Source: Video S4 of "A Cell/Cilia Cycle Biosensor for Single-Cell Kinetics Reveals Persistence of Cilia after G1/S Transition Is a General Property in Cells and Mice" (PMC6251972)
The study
The authors built a three-part fluorescent reporter, Arl13bCerulean-Fucci2a, that labels primary cilia and cell cycle stage together, and used it for live imaging in cultured cells and mice.

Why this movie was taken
To examine cilia when actin dynamics are disturbed. It films live mouse NIH 3T3 cells carrying one copy of the reporter, in serum-starved conditions, with or without CK-666 (200 µM in the related figure), an inhibitor of the ARP2/3 complex. ARL13B-Cerulean (cyan) marks cilia; mCherry-hCdt1 (magenta/pink) marks G1 nuclei; mVenus-hGem (yellow) marks S/G2/M nuclei. Colours are inferred from the frames. The opening layout has four panels: two above the line labelled Control, two below labelled CK-666, with a 20 µm scale bar and a clock reading 00:20 hr. The last frame is a different, wider single field whose treatment is not stated and whose small labels are hard to read. Frame interval not stated.

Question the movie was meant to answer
Does inhibiting ARP2/3 affect the shape, length or integrity of primary cilia over time, compared with control cells?

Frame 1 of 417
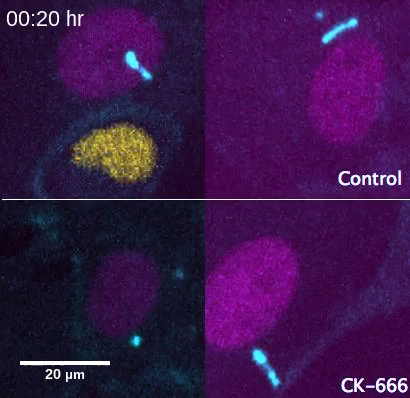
Starved fibroblasts mostly leave the cycle and convert the mother centriole into a basal body, from which a single microtubule-based primary cilium grows. ARL13B, a small GTPase anchored in the ciliary membrane, makes the whole organelle visible here, while hCdt1 and hGem are degraded at opposite cycle phases and so report G1/G0 versus S/G2/M. Cilium length reflects a balance between delivery of membrane and tubulin and their removal. From other work, branched actin built by ARP2/3 tends to restrain ciliary growth, and actin also helps cilia shed vesicles from their tips. CK-666 blocks ARP2/3, testing whether that network shapes or stabilises the cilium.

At 00:20, the four hCdt1-positive nuclei place their cells in G1 or quiescence. Both such control cells carry rod-like cilia, roughly 7–9 µm long, one swollen at one end. A neighbouring hGem-positive control cell shows no distinct cilium, only diffuse ARL13B, as expected if it has disassembled its cilium or holds it out of focus. Under CK-666, one cell bears a similarly long cilium, whereas the other has only a compact spot beside its nucleus, perhaps a short, newly forming or end-on cilium. The treated cilia therefore start from different states, and no drug effect can yet be judged.

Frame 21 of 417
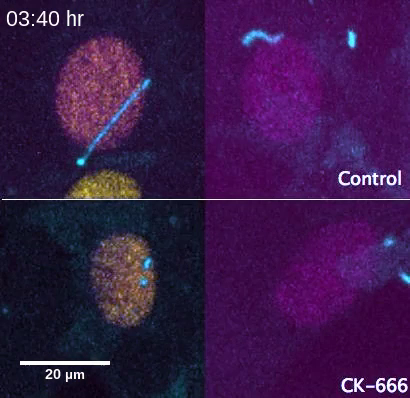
Long cilia are breaking apart in both conditions, so ARP2/3 activity is not obviously deciding whether a cilium fragments. The first control cell's cilium lengthens from about 7 to 24 µm without breaking, even as hGem rises alongside hCdt1 in its nucleus, so the cell is crossing from G1 into S still fully ciliated. The other control cilium draws out a thin strand ending in a bright bead between 00:50 and 01:30; by 01:40 the strand is gone, either shed or pulled back in. The cilium lengthens again to about 18 µm, a gap opens at 03:10, and by 03:30 only a wavy piece at the nucleus and a detached tip remain.

Under CK-666, the long cilium bends by 00:50 and reaches about 16 µm by 01:50. Ten minutes later it is two pieces: a stub of about 4 µm beside the nucleus and a distal segment of about 7 µm drifting away. Probably the membrane is pinched through near the bend, although a thin out-of-plane link is possible. The other treated cell also gains hGem, but its cilium stays short and ends as two spots, either fragments or bright ends with a dim shaft. The late hCdt1 dimming in the fragmenting treated cell may be focus loss, since hGem does not rise.

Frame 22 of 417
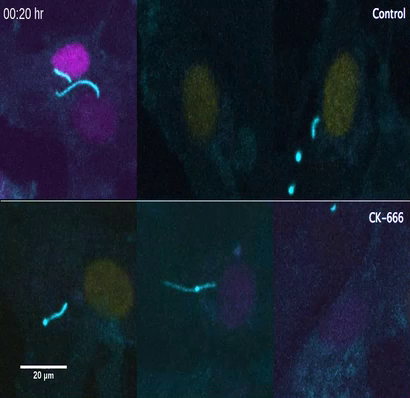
A new set of cells begins here with the clock back at 00:20, so nothing has changed in the earlier cells, and these show starting states only. They widen the earlier point that S/G2 entry does not require immediate cilium loss: one hGem-positive control cell and one hGem-positive CK-666 cell have cilia of roughly 7 and 11 µm beside their nuclei, whereas another hGem-positive control cell shows none.

The ciliated hGem control cell also has two compact ARL13B bodies strung out beyond its cilium, probably shed fragments, although their release was not filmed. In the other control field, two neighbouring hCdt1-positive cells bear cilia of about 8 and 21 µm. Under CK-666, one cilium swells at the end away from its nucleus, and another, about 23 µm long, bulges partway along its shaft. Membrane or trafficking cargo may be pooling there, possibly marking a later break. The last treated cell has only a distant ARL13B spot, whose owner is uncertain. Long cilia thus occur in both conditions.

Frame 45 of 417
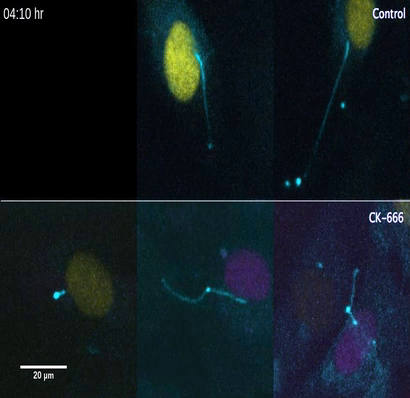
Cilia are stretching to extreme lengths in migrating control cells that have already entered S/G2. One draws out from about 7 to 46 µm while its nucleus moves away from the cilium's far end, which creeps up to the two ARL13B bodies by 02:50 and then stays beside them. Because those bodies stay almost still from 02:10 and the shaft thins and dims distally, the tip is probably stuck and the membrane pulled into a tether, rather than a full axoneme growing that fast. Its hGem-positive neighbour extends from about 9 to 29 µm as its hGem roughly doubles. In the hCdt1-positive control pair, the 21 µm cilium swells briefly near one end at 00:50 and is still whole when that view stops after 01:10.

Under CK-666, the hGem-positive cell's cilium shrinks from about 11 to 5 µm, mostly after 02:50, with no visible detached piece, suggesting resorption, though tilting is possible. The bulging cilium lengthens from about 23 to 39 µm without breaking; its bulge nears the far end by 01:50 and returns to the nuclear end by 04:00, as mobile membrane or cargo would. A third kinks and shortens from about 23 to 17 µm, with ARL13B concentrating at the bend. Bulges therefore form in both conditions.

Two cells that showed no cilium at 00:20 were probably out of focus, since their nuclei brighten as long cilia appear by 00:40.

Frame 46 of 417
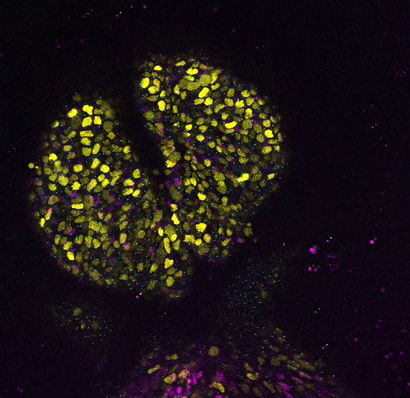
The scene has moved from starved fibroblasts to a proliferating intact tissue, probably the head of an early-somite mouse embryo at about E8.5, with two lobes flanking a midline groove, like the paired folds of the future forebrain. This is a new specimen, so it says nothing further about CK-666.

Most lobe nuclei carry hGem, which places their cells in S/G2/M. Their brightness varies widely, as expected of an unsynchronised population, because hGem accumulates as the cycle advances. hCdt1-positive cells are sparse, scattered deeper in the lobes and near the groove base, but commoner in the tissue below. In other early embryonic tissues G1 is short, which would explain this imbalance. A few larger, paler hGem-filled profiles near the lobe edge may be mitotic cells, whose nuclear contents have mixed with cytoplasm.

ARL13B forms tiny puncta among the hGem nuclei, probably short cilia, unlike the fibroblasts' long shafts. Their density suggests that many cycling cells are ciliated, but no punctum can yet be assigned to a particular nucleus.

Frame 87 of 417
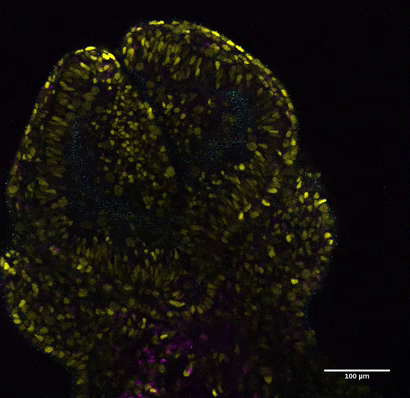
The embryo's head proves to be a hollow, actively cycling epithelium, and the view now passes from its surface into its interior. Whole layers replace one another in register, so this is almost certainly a focus series, not morphogenesis over time. The paired lobes are therefore probably vesicles of the early forebrain (prosencephalon), and the outer nuclei seen first were probably largely surface ectoderm covering them.

That ectoderm forms a thin rim of flattened, hGem-bright nuclei. Beneath it, elongated hGem nuclei stand radially, as in pseudostratified neuroepithelium, and ARL13B puncta line their inner face, where apical cilia would project into the lumen. Larger, rounded, pale hGem profiles near this face fit cells rounding for mitosis apically. The flanking swellings, probably pharyngeal arches, are also mostly hGem-positive, while hCdt1 cells form an arc below the head, possibly in the heart. The overall hGem dimming probably reflects light lost with depth, not cell-cycle exit.

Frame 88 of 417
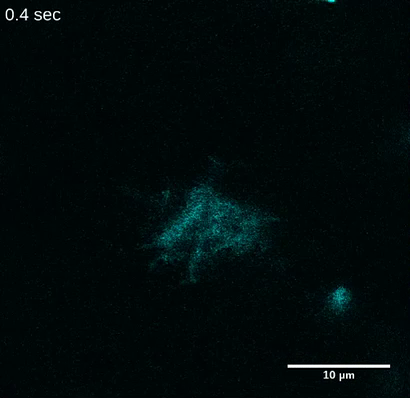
The specimen has changed again, and the reporter now probably marks motile cilia on a multiciliated cell, as in airway, oviduct or ependymal epithelium. ARL13B fills a tuft about 13 µm across, with several slender strands projecting from its edges, where each fibroblast carried a single shaft. Such a cell makes many basal bodies and grows an axoneme from each, so its membrane-anchored ARL13B signal merges into a brush. In other tissues these cilia beat together, many times a second, to move fluid. The clock, now at 0.4 sec, suits filming that motion, but a single moment cannot show beating; the ragged, smeared strands would fit cilia moving during the scan, or simply weak signal.

A separate ARL13B spot about 2 µm wide may be a neighbour's primary cilium seen end-on, or another structure out of focus. Neither nuclear reporter is visible, possibly because those channels are not shown, so cell-cycle stage cannot be read.

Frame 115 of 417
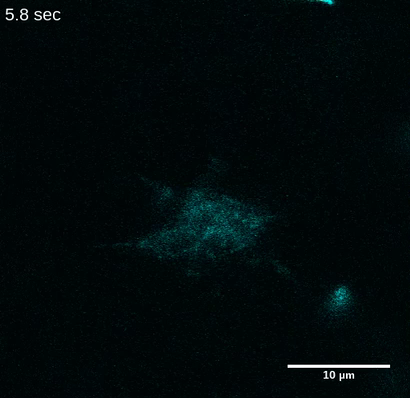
The multiciliated cell is actively moving its cilia, which strengthens the motile-cilia reading. Its ARL13B tuft changes outline at every sampled moment over 5.4 s while staying rooted in one place, and strands swing out on different sides, one reaching about 4 µm beyond the main mass by 5.8 s. Growth or membrane trafficking would be far too slow. At one edge of the tuft, a strand changes angle around a nearly fixed spot, as expected of a cilium, or small bundle, pivoting on its anchored basal body.

In other motile cilia, dynein arms use ATP to slide neighbouring microtubule doublets, bending the axoneme. The neighbouring ARL13B spot holds its position and shape, which argues against specimen drift and fits a non-motile primary cilium. The clock advances about 0.2 s per frame, probably slower than the beat, so neither its frequency nor its stroke direction can be read. Slight tuft dimming may be bleaching or focus.

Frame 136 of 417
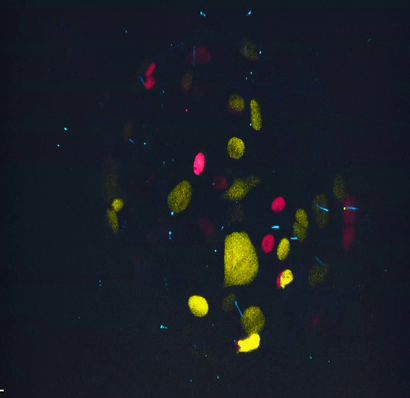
The system is now an epithelial organoid grown from adult mouse liver duct, as its title states, so this new specimen continues neither the beating cilia nor the CK-666 test. Its biliary cells are cycling out of step: hGem-positive S/G2/M nuclei outnumber the clearly visible hCdt1-positive G1/G0 nuclei, and hGem brightness varies widely. The half-growth, half-basal medium probably moderates mitogen supply, but without a comparison its effect cannot be judged.

ARL13B marks single rods up to nearly a nucleus long, plus many puncta that may be short or end-on cilia. Several rods lie against hGem nuclei, suggesting that some cycling cells stay ciliated, though overlapping layers make ownership uncertain. In native bile ducts, such cilia project into the lumen and sense flow and bile composition.

One very large, evenly hGem-filled profile may be a mitotic cell after nuclear envelope breakdown, or an enlarged nucleus. Two intensely bright, ragged bodies edged with hCdt1 signal are possibly dying cells. One moment cannot show progression.

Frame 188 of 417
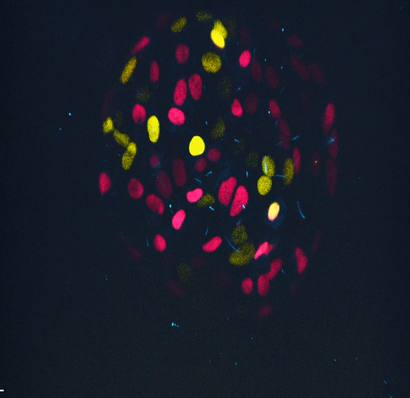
The organoid's biliary cells are entering S phase in some places while the population as a whole shifts toward G1/G0. Two neighbouring hCdt1-positive nuclei gain hGem, become double-positive, then lose hCdt1 and stay hGem-positive, the expected G1-to-S sequence. Their similar timing suggests they are sisters. A pair of ARL13B rods meeting at one point stays beside them throughout, strengthening the case that these cells keep cilia into S/G2. A more central double-positive nucleus also becomes strongly hGem-positive.

hCdt1 nuclei meanwhile become the majority. Falling mitogen supply or maturation could favour G1, but many more nuclei have also come into view, so focus or organoid movement may contribute. Their curved, edge-aligned arrangement now suggests a cyst wall.

The very large hGem profile vanishes early. Most other hGem nuclei dim at the same time as focus shifts, but many of them return and it does not. Two adjacent hCdt1 nuclei later appear near where it lay and brighten steadily, so they could be its daughters in early G1. My dying-cell reading of the two bright bodies weakens: both persist, one becoming a smooth, still double-positive oval and the other losing hGem relative to hCdt1.

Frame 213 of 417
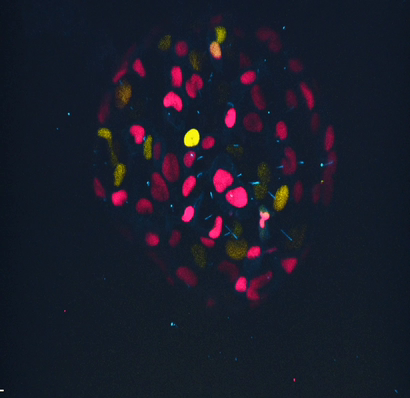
The organoid's biliary cells continue shifting toward G1/G0, and some appear to get there without dividing. An hGem-positive nucleus near the upper left edge and a very bright one at the top gradually lose hGem while gaining hCdt1, becoming double-positive. This is the reverse of S-phase entry. Without visible daughters, premature APC/C activation and exit from G2, or a missed mitosis, are possible. Many other hCdt1 nuclei brighten, including the large adjacent pair, which also round up and move slightly apart. Several hGem nuclei dim, although bleaching or focus could contribute. One central hGem nucleus stays intense and undivided, consistent with a long or arrested G2.

ARL13B rods persist among both populations, so this shift brings no general cilium loss.

The smooth double-positive oval, after holding its shape, shrinks, becomes lobed and rapidly loses hGem, with diffuse signal around it. That revives my dying-cell reading for this body: probably nuclear condensation with leakage, not normal G1 entry.

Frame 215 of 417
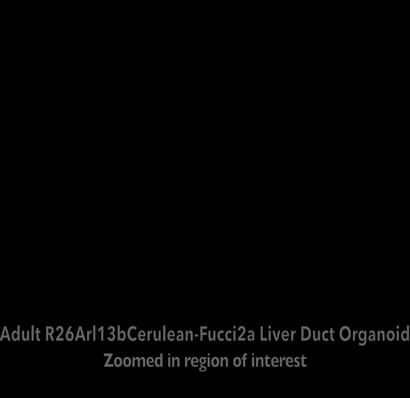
The organoid's biliary cells give no new information here: the last image of them repeats the one before, so the apparent standstill of nuclei, reporters and the fragmenting double-positive body is not evidence of stability, and a title card then ends the view. The blank field is likewise not a loss of reporter. The endpoint remains a mostly hCdt1-positive, G1/G0 population with scattered hGem-positive cells, one intense and still undivided, and cilia among both.

The title announces a zoomed region of interest in a liver duct organoid. If, as is likely, this enlarges the same recording, any cell-cycle transition seen there would be the same event viewed more closely, not an independent repeat. Its value would be in showing which rod belongs to which nucleus, and so whether a single biliary cell keeps its cilium as hCdt1 gives way to hGem, which overlapping layers have so far left uncertain.

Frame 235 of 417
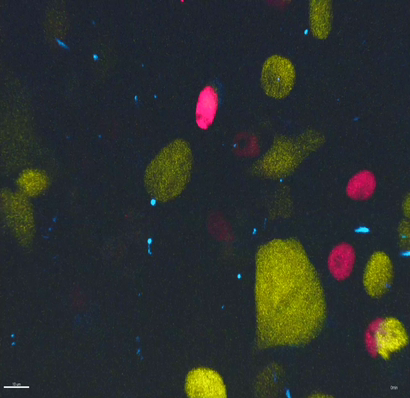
The liver duct organoid is back at its starting state (0 min), and its biliary cells are in mixed cycle phases, with hGem-positive S/G2/M nuclei outnumbering hCdt1-positive G1/G0 ones. The very large hGem profile here probably matches the one in the wide view, which supports its being the same recording.

That profile spans about 28 × 30 µm, against roughly 13 × 11 µm for typical nuclei, and has straight, angular sides like a cell pressed against neighbours. hGem therefore probably fills a whole cell, as after nuclear envelope breakdown, although no chromosomes or spindle are resolved and a leaky or dying cell remains possible.

ARL13B spots touch one pole of an oval hGem nucleus and lie beside another, making ciliated S/G2 cells plausible; a rod about 6 µm long near two hCdt1 nuclei still has no certain owner. In one body, an hCdt1 crescent abuts a ragged hGem mass, so overlapping nuclei are as likely as a single double-positive or dying cell.

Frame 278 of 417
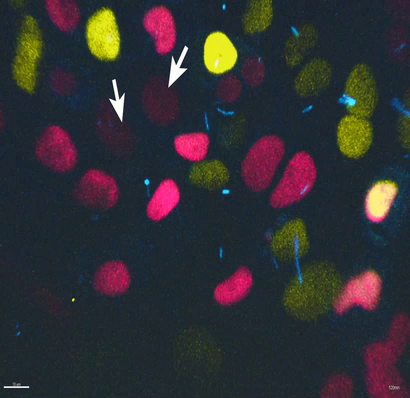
The organoid's biliary cells are dividing as well as entering S phase. An oval hGem nucleus with an ARL13B spot at one pole fades between 20 and 180 min, but other hGem nuclei fade with it as focus shifts, and it returns by 220–240 min as a broad, round hGem disc about 18–20 µm across, probably a mitotic cell whose nuclear envelope has opened. The ARL13B spot still overlies it at 220 min and is gone at 240 min, where the authors outline the empty place; hGem then nearly disappears by 260 min while neighbours stay bright, as expected when APC/C destroys it at mitotic exit. The cilium is therefore lost within about 20 minutes of mitosis, without gradual shortening first. In cultured kidney collecting-duct cells, too, cilia are often lost abruptly, by shedding (PMC6699714). From 480 min the authors' arrows mark two dim hCdt1 nuclei, probably daughters starting G1, though organoid drift leaves lineage inferred and no separation is visible. Faint ARL13B specks lie over one.

Elsewhere, a double-positive nucleus becomes intensely hGem-positive by 260–340 min with ARL13B against or overlapping it nearly throughout, strengthening the case for ciliated S/G2 cells.

Divisions like this are easily missed, so my earlier suggestion of cells reaching G1 without dividing is weaker.

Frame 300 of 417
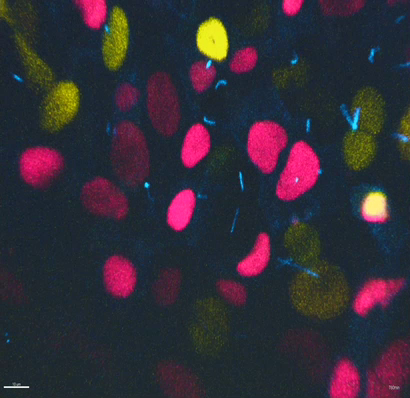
The two arrowed cells are advancing through G1, which strengthens their reading as daughters. hCdt1 rises slowly in both over about four hours, with no hGem, while their nuclei become better defined ovals about 19 µm long; refocusing may contribute. ARL13B specks recur at one pole of one nucleus, possibly a cilium regrowing, but no clear rod is established.

The large adjacent pair and two small nuclei below the intense hGem nucleus also accumulate hCdt1. The intense nucleus stays undivided, but its ARL13B spot shifts to the gap beside a small hCdt1 nucleus, so my case for a ciliated S/G2 cell there weakens.

A large hGem nucleus gains weak hCdt1 without visible division, and a lobed double-positive one loses hGem. Exit from G2 without mitosis therefore remains possible. Between two hGem nuclei, a compact ARL13B cluster opens into a V, either two neighbours' cilia or one biciliated cell. The oval double-positive nucleus shrinks late, fitting condensation.

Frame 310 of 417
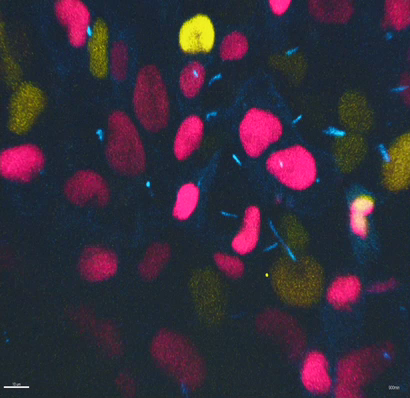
The organoid's biliary cells keep their cycle phases over these two hours or so, while nuclei turn, narrow and slide past one another and one cell goes on breaking down. Its condensed oval double-positive nucleus draws out and pinches into two lobes without resolving separate daughters. Diffuse ARL13B signal around it may be leakage or autofluorescence. A dying cell's nucleus fragmenting fits best, though deformation by neighbours is possible.

The intense hGem nucleus stays undivided, flattening slightly rather than rounding up as a cell entering mitosis would. The ARL13B rod once near it now overlies the small hCdt1 nucleus below, so it probably belongs to that G1/G0 cell.

The V of ARL13B folds into a thicker, nearly single bundle still meeting the gap between its two hGem nuclei, as cilia rooted close together would. Elsewhere two crossed rods part into one about 15 µm long and one about 5 µm, so they are separate cilia. Beside one presumed daughter, a hooked ARL13B signal brightens, possibly a regrowing cilium or refocusing.

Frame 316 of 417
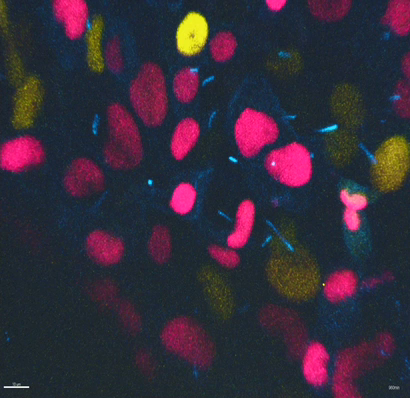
The condensed cell moves abruptly into a later stage of breakdown: its nucleus probably loses the ability to hold hGem. Between 900 and 920 min, hGem falls sharply in the pinched lobes while a mixed hGem and ARL13B haze surrounds them, then little changes through 960 min. A sudden drop with signal appearing outside fits a ruptured or leaky nuclear envelope better than ordinary APC/C degradation, although degradation could contribute. hCdt1 stays concentrated in the lobes, perhaps trapped in condensed chromatin, so their hCdt1-only appearance should not be read as G1. The lobes deform but do not separate as daughters.

Neighbouring biliary cells keep their phases, and the intense hGem nucleus remains undivided. The hooked ARL13B signal beside one presumed daughter straightens into a rod of about 6 µm, strengthening the case for a regrowing cilium, though rotation into the focal plane could also lengthen it. The rod over the small hCdt1 nucleus shifts to that nucleus's edge, remaining associated with it.

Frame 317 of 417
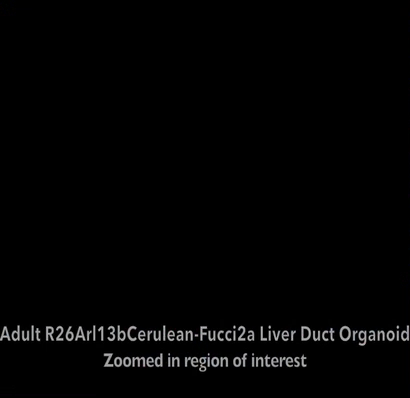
The biliary cells show no new behaviour here: a title card replaces the organoid at 960 min, so the loss of every signal says nothing about the cilia or the reporter. The view leaves the organoid mostly in G1/G0, with hCdt1 nuclei outnumbering hGem ones. One intense hGem nucleus is still undivided, the leaky cell's lobes are still joined, and ARL13B rods remain scattered through the field.

The card again announces a zoomed region of interest in an adult liver duct organoid. The next view is therefore probably another enlargement of the same recording, though a different organoid is possible. If the same cells reappear, their transitions should not be counted twice. A closer view would be most useful for assigning rods to particular nuclei and for showing whether a cilium disappears before division and regrows in the daughters, which the arrowed pair only suggested.

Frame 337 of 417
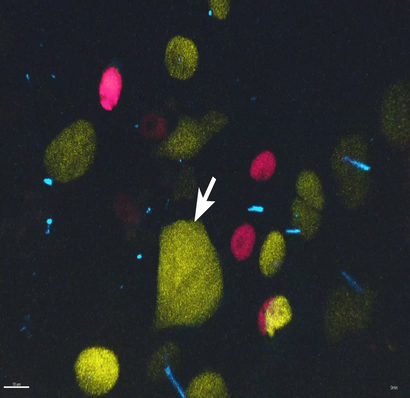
The organoid's biliary cells are back at 0 min, in the same mix of cycle phases, and the matching nuclei and ARL13B rods show this is the same recording replayed, so nothing here is a new event. The authors' arrow now picks out the very large hGem-filled cell, about 26 × 30 µm.

Its almost even hGem, reaching straight, angular borders, fits a mitotic cell whose nuclear envelope has broken down and let hGem fill the cytoplasm. A faint darker diagonal band crosses it, possibly chromosomes at a metaphase plate excluding the reporter, but it is barely above the noise. No ARL13B rod lies on this cell; the nearest small spot is about 8 µm beyond its edge. That would suit a cilium already lost before division, although one could sit out of focus.

The arrow suggests the authors follow this cell's fate. If it is in mitosis, its hGem should soon be lost and two hCdt1 nuclei should later emerge where it lay.

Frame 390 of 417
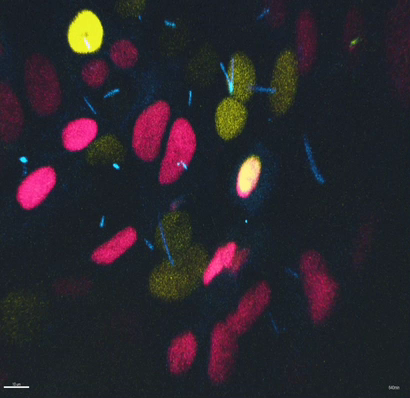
The very large hGem-filled cell probably does divide. Its hGem falls to about a quarter in 20 min and is gone by 40 min. Part of this is a focus shift that dims neighbouring hGem nuclei too, but many of those return by about 240 min and this cell does not, as expected if APC/C destroys hGem at mitotic exit. hCdt1 needs hours to accumulate, so newborn daughters go dark. The authors' arrows then mark two side-by-side nuclei, barely detectable at 320 min, clearly hCdt1-positive by 420 min and brighter by about 640 min, without hGem. They emerge where the large cell lay once drift is judged against a neighbouring pair, and their matched timing and size, about 20 × 12 µm, fit sisters. Chromosome separation is not visible, so lineage remains inferred. Their hCdt1 rise therefore probably marks early G1 after division.

A short ARL13B rod, about 2–4 µm, lies over one presumed daughter from about 400 min; none overlies the other, although a second short rod lies close beside the pair. That fits cilia regrowing in G1, although the rod could belong to an overlying cell.

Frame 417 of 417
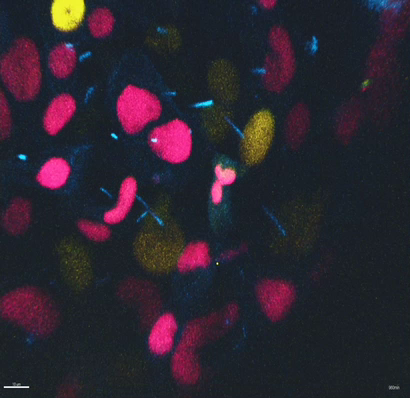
The presumed daughters go deeper into G1/G0, and neither re-enters S phase by 960 min, about 15 hours after the inferred division. hCdt1 keeps rising in both without hGem, while their nuclei change from long ovals of about 20 × 12 µm to broader shapes of about 18 × 13 µm. Their projected area barely changes, so this is probably reshaping as the cells settle, not nuclear growth, although tilting could contribute.

The ARL13B rod on one daughter stays with its nucleus for five hours as that nucleus moves and reshapes. This strengthens its ownership and weakens my overlying-cell alternative. It remains about 2–4 µm, ending as a spot at the pole facing the sister, so it is maintained without clear elongation; the apparent shortening may be rotation. Another short rod persists close beside the pair and could be the sister's.

Elsewhere, the leaking condensed cell and the closing V are the same events replayed, not independent repeats.

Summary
A primary cilium grows from the mother centriole, which is needed again for the spindle, so ciliation and division must be coordinated. ARL13B shows the ciliary membrane, hCdt1 G1/G0 and hGem S/G2/M.

In the first fibroblast set (00:20–03:40), one control cilium lengthened from about 7 to 24 µm as its cell gained hGem, while cilia in both conditions appeared to fragment. In the second set, migrating hGem-positive control cells drew cilia out to about 29 and 46 µm. CK-666-treated cilia variously lengthened, kinked or shrank.

The file then shows a probable focus series through a mostly hGem-positive early embryonic head with tiny ARL13B puncta, and a multiciliated tuft moving over about 5 s.

In a liver duct organoid (0–960 min), biliary cells entered S phase, some probably divided, and the visible population shifted toward G1/G0, partly because more nuclei came into view. A very large hGem-filled cell went dark by 40 min; two hCdt1-positive presumed daughters appeared from about 320 min. A second cell lost its ARL13B spot between 220 and 240 min and its hGem by 260 min. One condensed cell probably died, leaking hGem at 900–920 min.

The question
The movie answers it only partly, in frames 1–45; later scenes do not test CK-666. Cilia persisted, reached tens of micrometres and changed shape in both conditions, so ARP2/3 activity is not strictly required for any of these. Fragmentation also occurred in both: one treated cilium became two pieces between 01:50 and 02:00, and a control cilium broke at 03:10–03:30, perhaps after losing a thin distal strand by 01:40 (frame 21). Bulging, kinking and shortening under CK-666 (frame 45) hint at altered membrane or stability, but control cilia also swelled and kinked. The longest cilium was a control. With so few cells, mixed cycle stages, focus changes and no filmed pre-drug baseline, an effect on length or break frequency is unresolved. Extra ARL13B can itself promote ciliary elongation (PMC6219037), so the reporter may exaggerate lengths in both conditions.

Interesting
1. A control cilium reaches about 46 µm as its nucleus moves away from a nearly fixed tip (frame 45). The tip may adhere while ciliary membrane is pulled into a tether. I am moderately confident. Acetylated-tubulin or live axoneme labelling would show whether microtubules extend throughout; severing the tip should cause recoil.

2. Fibroblasts carry long cilia while hGem-positive. In the organoid, a pair of rods stays with two nuclei from hCdt1-positive to hGem-positive, and another cell keeps its ARL13B spot until about 20 minutes before hGem drops at inferred division (frames 21, 45, 188, 278). Cilium loss may therefore come late, at mitosis, and abruptly. I am fairly confident for the fibroblasts, moderately so in the organoid, where ownership is inferred. EdU, centriole markers and 3D tracking would test it.

3. Some biliary nuclei lose hGem and gain hCdt1 without visible daughters, while an intense hGem nucleus stays undivided to 960 min (frames 213, 417). This could mean G2 exit without mitosis, or G2 arrest, yielding polyploid cells. My confidence is low, because faint mitoses are easily missed. A histone marker with DNA-content measurement would decide.

